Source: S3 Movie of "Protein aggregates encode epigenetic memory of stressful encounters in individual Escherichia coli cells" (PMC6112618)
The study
The authors use time-lapse fluorescence microscopy to follow intracellular protein aggregates in living E. coli, formed after sublethal stress or by expressing an aggregation-prone protein, and test what they mean for the cells that carry them.

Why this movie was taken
It belongs to the work with a synthetic aggregate system that needs no outside stress. Strain MG1655 ΔlacY carries plasmid pTrc99A-mCer-cI78EP8, an IPTG-inducible fusion of the cyan fluorescent protein mCerulean3 to a misfolding mutant fragment of the lambda repressor. Cells were induced with 1 mM IPTG, then washed into glucose medium to halt production, and one cell was filmed at 37 °C on an agarose pad. Left: phase contrast. Right: CFP fluorescence (white), showing where the fusion protein is, with computed cell outlines in green. The clock, top left, gives time after induction was halted, apparently h:min, from 00:00 to 03:04; frames are roughly 8 min apart. Scale bar 2 µm.

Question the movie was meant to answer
Once production has stopped, what happens to the fluorescent protein, in location and amount, as the cell grows and divides?

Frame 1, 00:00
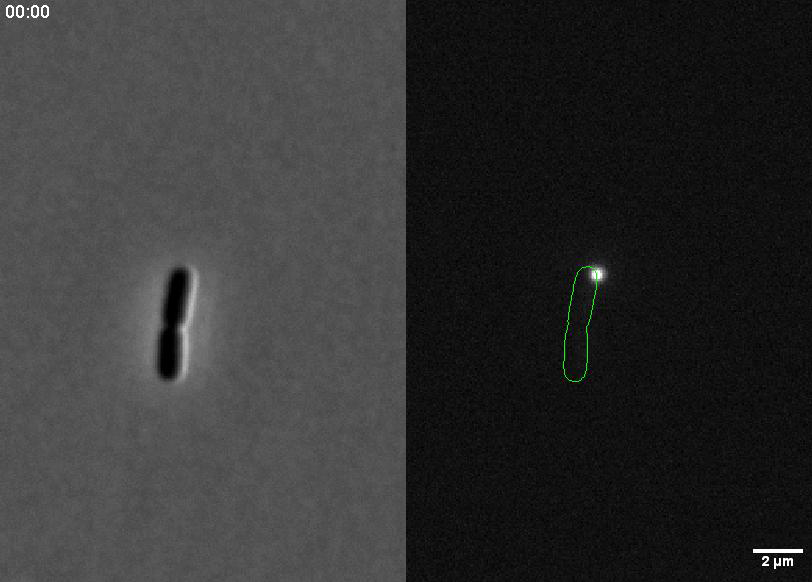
This E. coli cell carries an aggregation-prone protein it can no longer usefully fold: mCerulean3 fused to a misfolding lambda repressor fragment. Such proteins expose hydrophobic surfaces and stick together. In E. coli generally, large aggregates diffuse slowly and are kept out of the space filled by the nucleoid, so they tend to settle at the poles, while chaperones such as DnaK and ClpB can extract and refold their contents and proteases can degrade them. With IPTG washed out and glucose added, new synthesis should largely stop, so the fusion protein already made can be followed. It could be dissolved, degraded, split between daughters, or kept whole and inherited by one of them.

At the start, the visible fusion protein is gathered in one compact, bright focus at one pole, and the rest of the cytoplasm is near background, so little soluble protein is detectable. The focus slightly overhangs the outline, probably because the two channels are imperfectly aligned. The cell is about 4.6 µm long and already deeply constricted at its middle, so it is late in division, although the outline still treats it as one cell. Only the half with the focus is positioned to inherit the aggregate, which sets up an asymmetric division.

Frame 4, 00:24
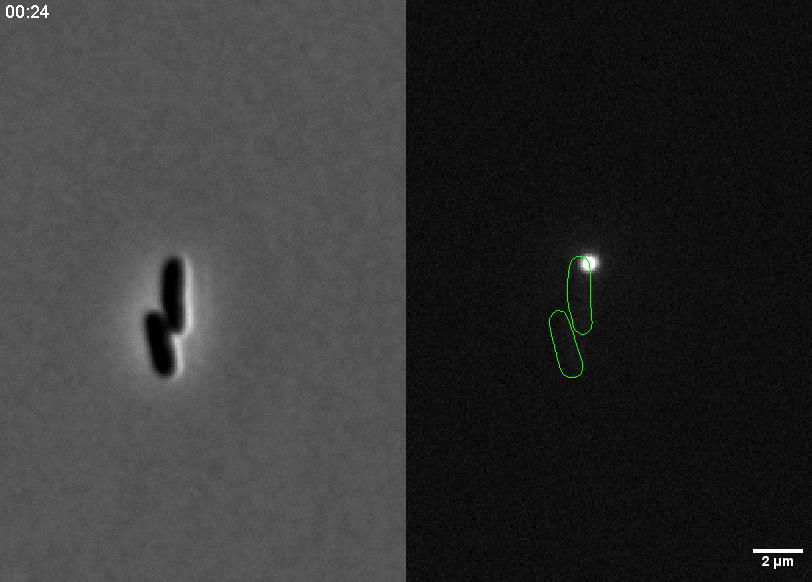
The cell has finished dividing, and the aggregate has gone whole to one daughter. The two daughters are outlined separately by 00:08, and by 00:16 their new poles have slipped past each other, so they now lie partly side by side, as expected once the septal wall joining them is split and both keep elongating. The focus stays at the pole away from the division site, which is the old pole of its daughter. An aggregate too large to pass the nucleoid would behave this way without any active anchoring.

The focus has not dissolved; its unsaturated halo is about 1.5 times brighter than at the start, and the focus is broader. The carrier's cytoplasm also brightens: level with its sister's at 00:08, it is now nearly twice as bright, while the sister stays at baseline. Capture of a soluble pool would not raise both. Late maturation of mCerulean3, residual synthesis in this cell, or refolding of trapped fusion with some release could. Both daughters lengthen by roughly a fifth to a quarter between 00:08 and 00:24, reaching about 3.1 µm (carrier) and 2.8 µm, so the aggregate has no obvious growth cost so far.

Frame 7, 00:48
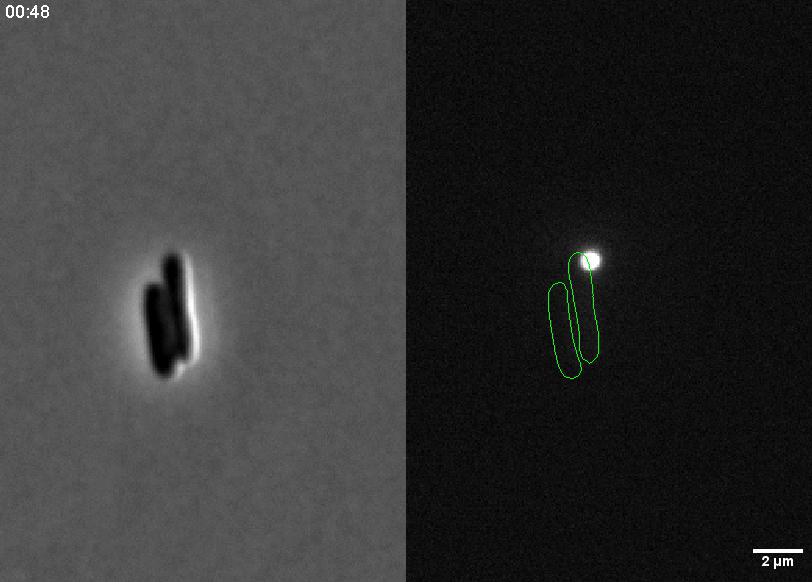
Both daughters are in their elongation phase, and the aggregate stays parked while the carrier grows away from it. Between 00:24 and 00:48 the carrier lengthens from about 3.1 to 4.5 µm and its sister from about 2.8 to 3.9 µm, with no clear constriction in either. Both grow by roughly 40%, implying a doubling time near 45–50 min, so carrying the aggregate still has no visible growth cost.

E. coli inserts new wall along its sides while its poles stay largely inert, so an aggregate held at the old pole keeps its place as mid-cell moves farther away. The old poles barely shift here; the new poles slide past each other, probably guided by cell-to-cell contact and confinement under the agarose.

The focus remains single, and its unsaturated halo has risen to about 2.4 times its starting level, so fluorescent protein is accumulating rather than dissolving away. The steady rise favours continued maturation, late synthesis or refolding over a brief focal shift. The carrier's cytoplasm stays about twice as bright as its sister's, so a small diffuse pool coexists with the aggregate despite dilution by growth. The sister remains at the baseline level.

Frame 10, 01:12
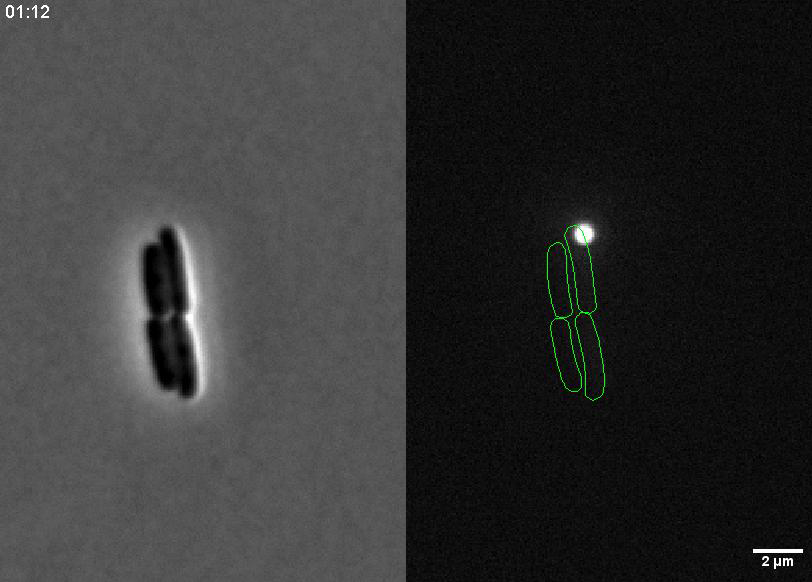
Both lineages complete a second division, and the aggregate again passes undivided to one cell, so only one of four now carries the focus. The carrier and its sister constrict near mid-cell at almost the same time. The outlines separate the carrier's daughters by 01:04 and the other pair by 01:12, although a cleft already crosses both cells at 01:04. Each pair is nearly equal in length, about 3.6 µm in the carrier lineage and 3.0 µm in the other, so FtsZ-driven division still finds mid-cell despite the polar aggregate.

The focus travels outward with the old pole as the cells elongate, so the inheritor is the cell with the older pole. Its new sister receives the pole made at the previous division and no focus, but not nothing: its cytoplasm is nearly twice as bright as that of a cousin equally far from the focus. The carrier's faint diffuse pool was probably split between both daughters, as soluble protein would be. The focus shows no loss; its halo stays near 2.5 times the starting level, so the early rise has slowed.

Total length rises about 1.6-fold in both lineages, a doubling time near 35 min, faster than over the previous interval and still without visible growth cost.

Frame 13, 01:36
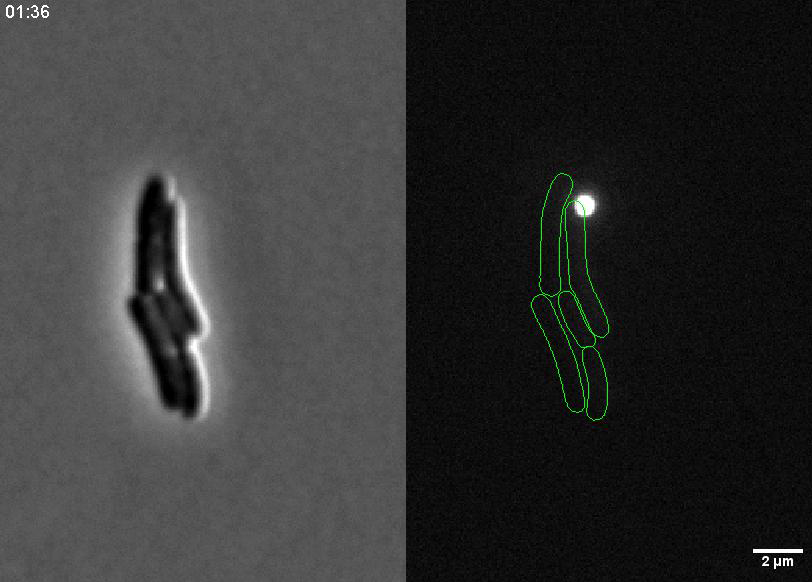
The carrier's sister, which received no focus, is the first cell of the third generation to divide, leaving one carrier among five cells. Its outline is notched near mid-cell at 01:28 and splits by 01:36, about 32 min after it was born. The daughters measure roughly 2.5 and 3.0 µm, though outline error makes that inequality uncertain.

The carrier, about 5.7 µm long, is still outlined as one cell. This is not evidence that the aggregate delays division, since two aggregate-free cells of about 5.0 µm are also undivided. The carrier has grown about 1.6-fold since 01:12, as have those cells, so elongation still shows no visible cost.

As the carrier and its sister elongate, their new poles slide past each other and the carrier bends, probably under compression from its neighbours. The aggregate still travels with the carrier's old pole. Its single focus and undiminished halo argue against large net loss by disaggregation or proteolysis. The carrier's cytoplasm nevertheless stays about twice as bright as that of aggregate-free cells although its volume has grown, so the diffuse pool is probably being topped up, perhaps by slow release from the aggregate or by residual synthesis.

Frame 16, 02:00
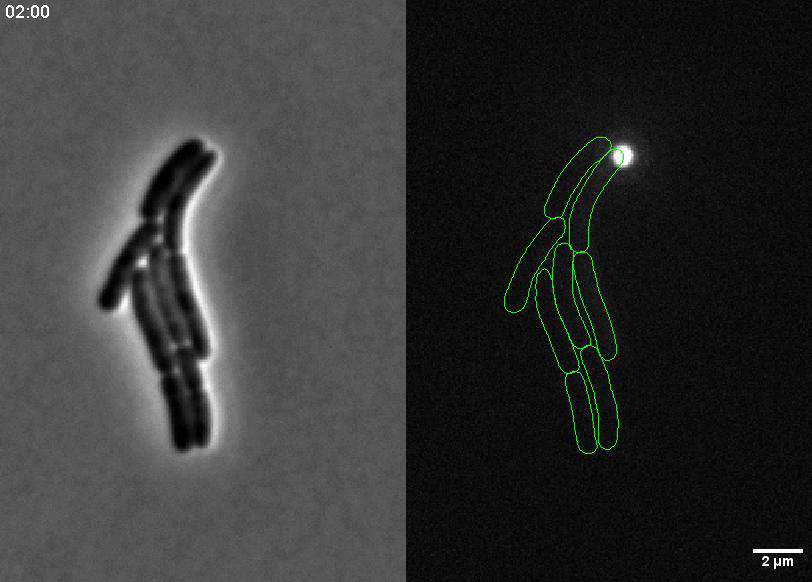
The remaining three cells complete the third round, and the aggregate passes whole for a third time, leaving one carrier among eight cells. The two cells of the aggregate-free lineage divide by 01:44 and 01:52; the carrier comes last, its outline splitting into two halves of about 4.5 µm by 02:00. The inheritor again has the oldest pole, with the focus at its tip. Its new sister receives no focus but shares the faint diffuse pool: its cytoplasm is nearly twice as bright as that of aggregate-free cells at similar distances.

The carrier's cycle lasted about 56 min, against 32–40 min for the other three cells, so a division delay now looks more plausible than my last note allowed. Yet it lengthened about 1.6-fold in 24 min, matching the other lineages, so elongation is not visibly slowed. The aggregate may have hindered septation, but bending, normal cell-to-cell variation or late outline splitting are also possible in one lineage.

One aggregate-free daughter swings out of line, probably as elongation compresses the end-to-end chain until it buckles. The focus shows no loss; its halo has crept up to about three times the starting level.

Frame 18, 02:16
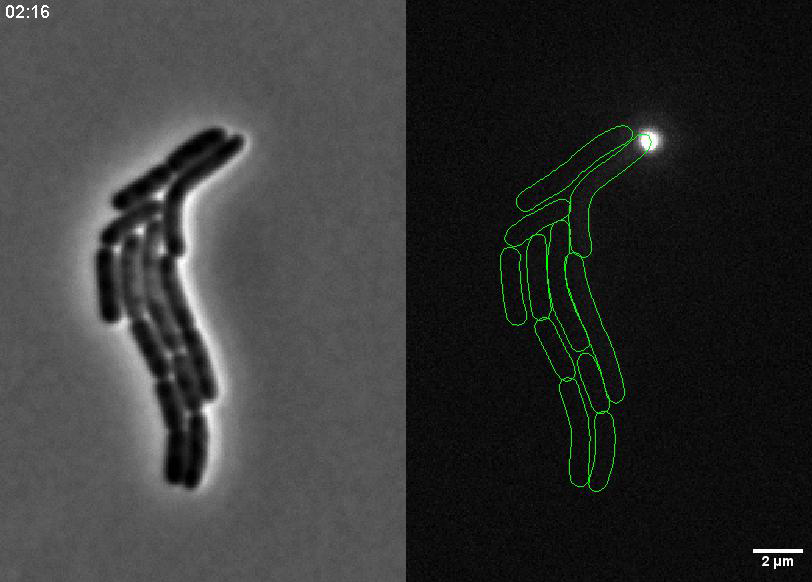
A fourth round of division has begun, and the lineage outgrows the aggregate: one of eleven cells carries the focus. Three cells without it divide, one by 02:08 and two by 02:16, including the one that swung outward. That cell first bends near its middle and then separates at the bend, perhaps because compression folds it at a constriction that is already weaker.

The carrier and its newest sister each lengthen from about 4.5 to 6.2 µm, so elongation still shows no aggregate cost. The sister already has a cleft only 16 min after its outline split, while the carrier shows none clearly. Born long, the sister was probably well into its next division cycle, so the late 02:00 split looks more like delayed separation than slowed growth. The carrier's lag remains weak evidence from one cell.

The sister's faint cytoplasmic signal falls toward that of its neighbours as it elongates, as expected if it inherited soluble protein and makes little more. The carrier's own cytoplasm does not fade, which points to a source in the carrier. The carrier bends more sharply, yet its focus remains at the oldest pole without loss.

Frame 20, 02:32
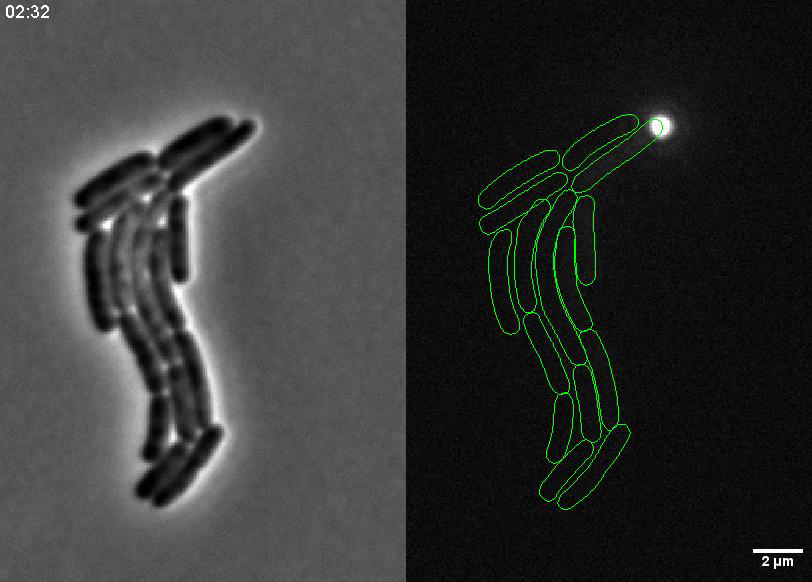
The carrier has now divided a fourth time, again passing the aggregate whole to the cell with the oldest pole, so one of fifteen outlined cells has the focus. Its sister and two other cells without a focus split first, by 02:24, and the carrier follows by 02:32, separating at its sharp bend. The newest sister takes a share of the diffuse pool: its cytoplasm is about twice as bright as most cells at similar distances, and it is now a separate cell lying at an angle to the carrier, so scattered light from the focus cannot explain this.

This cycle took the carrier about 32 min, close to the usual 32–40 min, so the earlier 56-min cycle was not a lasting aggregate-induced delay. An aggregate-free cell inside the cluster, now about 7 µm long, is still outlined as undivided. Together, the carrier and its new daughter are about 1.3 times the carrier's length at 02:16, similar to the sister lineage.

The division looks unequal: the inheritor is about 4.6 µm and its new sister 3.6 µm. The aggregate may displace the nucleoid and division site away from the old pole, but bending or outline error could also explain this single case. The focus remains compact, without loss.

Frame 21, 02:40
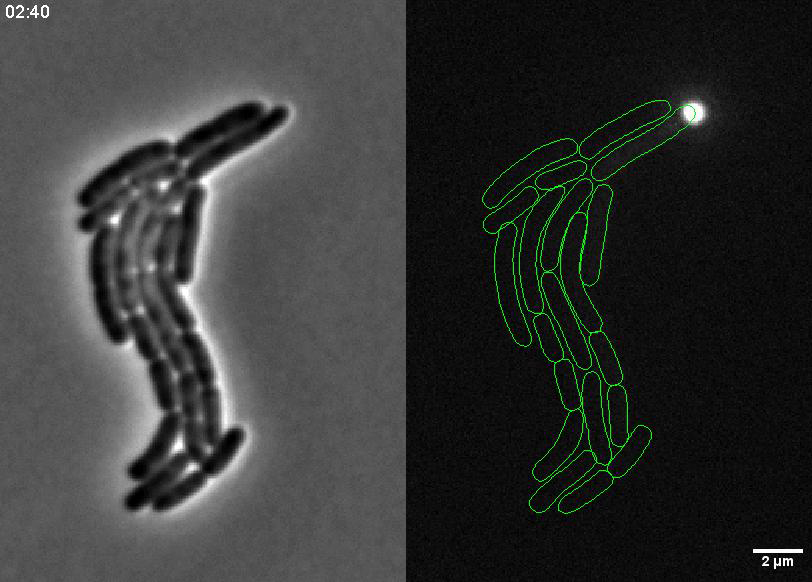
The population without a focus expands by a burst of divisions while the aggregate stays in one cell, now one of twenty outlined cells, up from fifteen eight minutes earlier. All five divisions occur in cells without a focus. The long, late cell inside the cluster splits near its middle into halves of roughly 4.2 µm, completing the fourth round, so its delay was temporary. Its lateness also shows that cycle length varies without a visible aggregate, which weakens the case for blaming the carrier's earlier 56-min cycle on its cargo. The other four splits probably begin the fifth round.

The carrier lengthens from about 4.6 to 5.0 µm, perhaps slightly less in proportion than several aggregate-free cells (around 15%), but one interval with outline error cannot establish a growth cost.

The carrier and the aggregate-free cousin lying alongside it are displaced outward together, probably by cells elongating behind them, while the carrier's true sister stays behind at the colony's inner bend. The focus moves about 1.4 µm with its pole, still compact. It does not disperse, but the carrier's cytoplasm is more than twice as bright as the cousin's at equal distance from the focus, so part of the fusion protein is diffuse.

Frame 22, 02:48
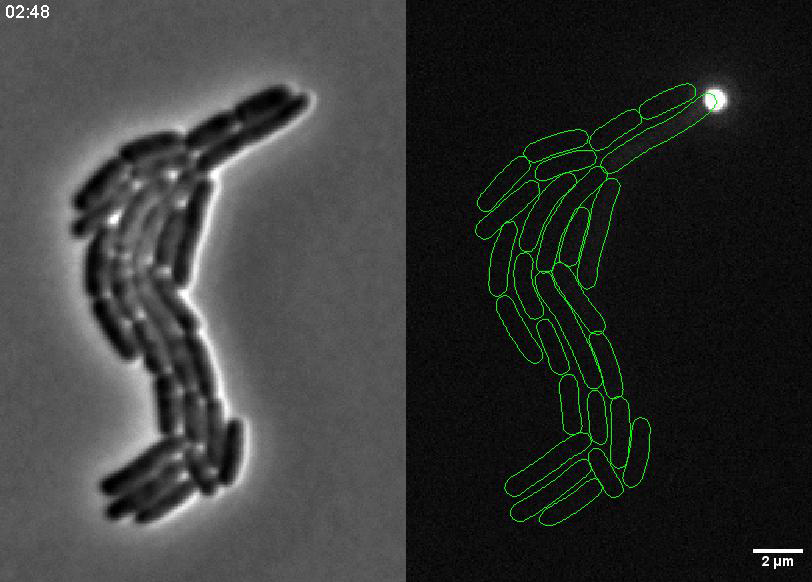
The population without a focus continues its fifth round of division while the carrier does not divide, so one of twenty-six outlined cells now has the focus. Six other cells split. They include the aggregate-free cousin lying alongside the carrier, which divides about 24 min after its own outline split. The carrier's newest sister, born at 02:32 and lying at the colony's inner bend, has not divided.

The carrier lengthens from about 5.0 to 5.5 µm, still without a clear cleft. Since 02:32 it has grown roughly 20%, against about 30% for its sister. That hints at slower elongation, but one pair measured from outlines cannot establish a cost, especially after earlier cycles of matched growth.

At the far end of the colony, a cell splits and one daughter angles outward while its neighbours rotate and pack side by side, probably because elongation pushes newly separated cells into the gaps.

The focus is carried about 1 µm outward with the old pole, still single and without loss. The carrier's cytoplasm remains more than twice as bright as the cousin's, whereas the sister's inherited faint signal is slightly lower than at birth, as dilution by growth would produce.

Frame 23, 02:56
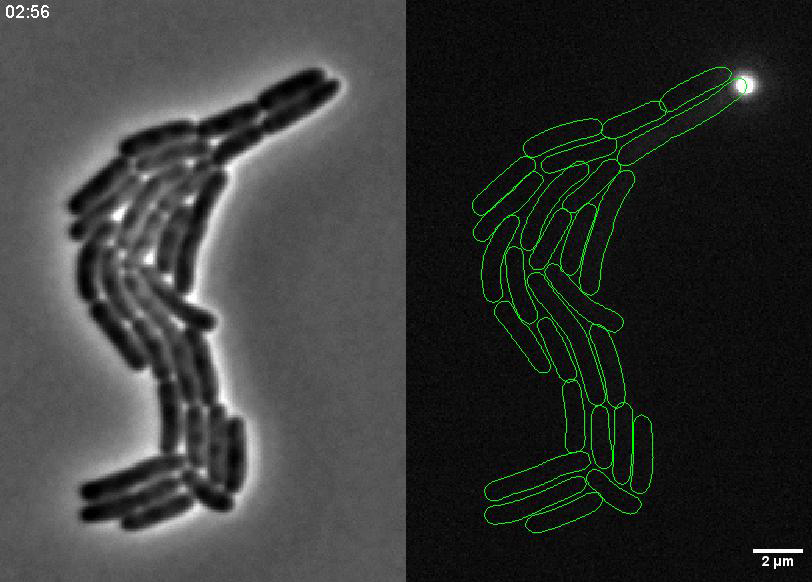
The carrier is nearing its fifth division, and its septum is again forming off-centre. Phase contrast shows a cleft across it, although the outline still treats it as one cell of about 6.1 µm. The cleft lies roughly 40% of the way from the newer pole, leaving an aggregate-bearing side of about 3.6 µm and an aggregate-free side of about 2.3 µm. The previous carrier division was unequal in the same direction, so this strengthens the idea that the aggregate takes up polar space and displaces the nucleoid, and with it the FtsZ ring. Nucleoids are not labelled, so this remains a guess.

The carrier lengthens by about 10%. The cleft appears by 24 min after its last split, so there is no division delay. One bent aggregate-free cell in the interior divides, leaving the focus in one of twenty-seven outlined cells. Another pivots out of the mid-colony chain, probably pushed free by elongating neighbours. The focus stays at the oldest pole; its slightly softer look could be focus drift. The faint diffuse signal lies on both sides of the carrier's cleft, so the daughter that misses the aggregate is set to receive some soluble fusion protein.

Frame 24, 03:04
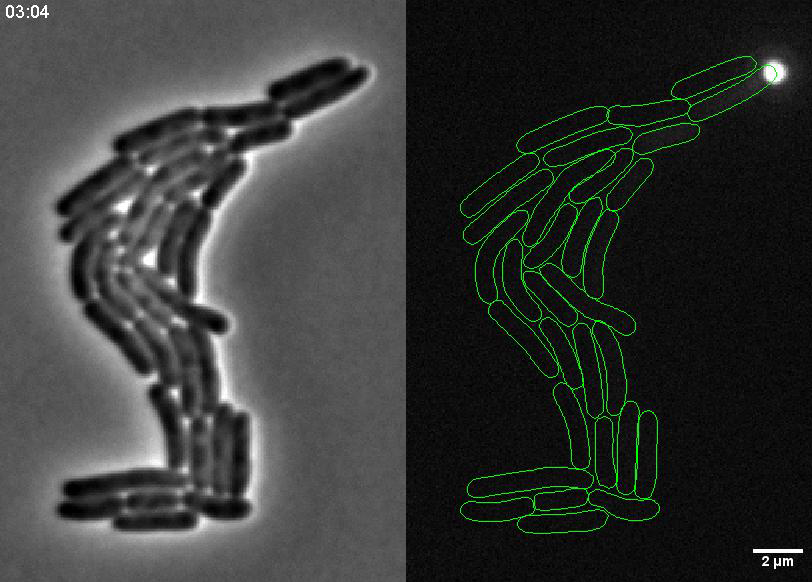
The carrier completes its fifth division and the aggregate again passes whole to the cell with the oldest pole, leaving the focus in one of thirty-one outlined cells. The inheritor measures about 4.1 µm and its new sister 2.8 µm. The split took about 32 min; the sister born at 02:32 also divides now, so both had the same cycle length. Over that cycle the carrier lineage lengthened about 1.5-fold and the sister lineage about 1.7-fold, a hint of slower elongation too weak to establish a cost.

That sister yields daughters of about 3.6 and 2.5 µm. Two aggregate-free cells also divide unequally: 3.9 and 2.9 µm in the interior, 3.0 and 2.2 µm at the far end. This weakens my suggestion that the aggregate displaces the division site; bending, crowding or outline error could produce such inequality without it.

Elongating cells push the carrier's pole outward by about 1.3 µm. The focus is still single and looks sharper, so the earlier softening was probably focus drift. The carrier's newest sister is two to three times as bright in its cytoplasm as equally distant cells. Over three hours most of the visible protein has stayed in one old-pole aggregate, while a faint diffuse fraction has been shared with each newest sister.

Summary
The misfolding lambda repressor fragment in this fusion probably self-associates into an aggregate too large to pass the nucleoid, while the inert *E. coli* pole keeps its place as the side walls elongate. At 00:00 the visible fusion protein is already one focus at one pole of a constricting cell. The first division, outlined by 00:08, delivers it whole to one daughter. The carrier divides again by 01:04, 02:00, 02:32 and 03:04, and each time the daughter with the older pole keeps the focus. Other cells multiply around it, giving one focus among four cells at 01:12, eleven at 02:16, twenty at 02:40 and thirty-one at 03:04. The focus's unsaturated halo rises about 2.4-fold by 00:48, then creeps to over threefold. A faint diffuse signal also appears in the carrier's cytoplasm by 00:24, persists, and is shared with its new sister at division. Carrier cycles last 32–56 min, against roughly 24–40 min for most other cells, with no lasting delay; the last pair of sisters both took 32 min. Elongating cells buckle the colony and push the carrier's pole outward.

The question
After production is halted, most of the visible fusion protein stays in one polar aggregate and passes undivided to the old-pole daughter through five divisions. A small part does not: the carrier's cytoplasm is about twice as bright as that of equally distant aggregate-free cells, and its new sisters at 01:12, 02:00, 02:32 and 03:04 inherit this faint signal, which declines as they grow. The amount in the focus does not fall. Its core is saturated on display, but the unsaturated halo brightens to about 02:16 and then holds, so there is no large net disaggregation or degradation. Slow loss balanced by maturation, residual synthesis or refolding cannot be excluded, and non-fluorescent protein is invisible here.

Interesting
The aggregate brightens after induction stops, fastest before 00:48. I am fairly sure of the rise, but not its cause: fluorophore maturation, residual synthesis or refolding of trapped fusion are all possible. Unsaturated whole-cell intensity, with and without a translation inhibitor, would separate synthesis from the others.

The carrier keeps a diffuse pool that growth and division should dilute, while its sisters' pools decline. This suggests a source within the carrier, perhaps slow release from the aggregate. Inclusion bodies of another protein dissolve after synthesis stops with the help of ClpB and DnaK [PMC552319]. Confidence is moderate that the pool is real and low on its origin; photobleaching the cytoplasm, in wild-type and *clpB* mutant carriers, would test release.

The carrier's last two divisions (02:32, 03:04) look unequal, with the aggregate-bearing daughter longer. The aggregate might displace the nucleoid and Z-ring, but confidence is low because other cells also divide unequally and crowding bends cells. Labelling nucleoids and FtsZ in many carriers confined in straight channels would test this.

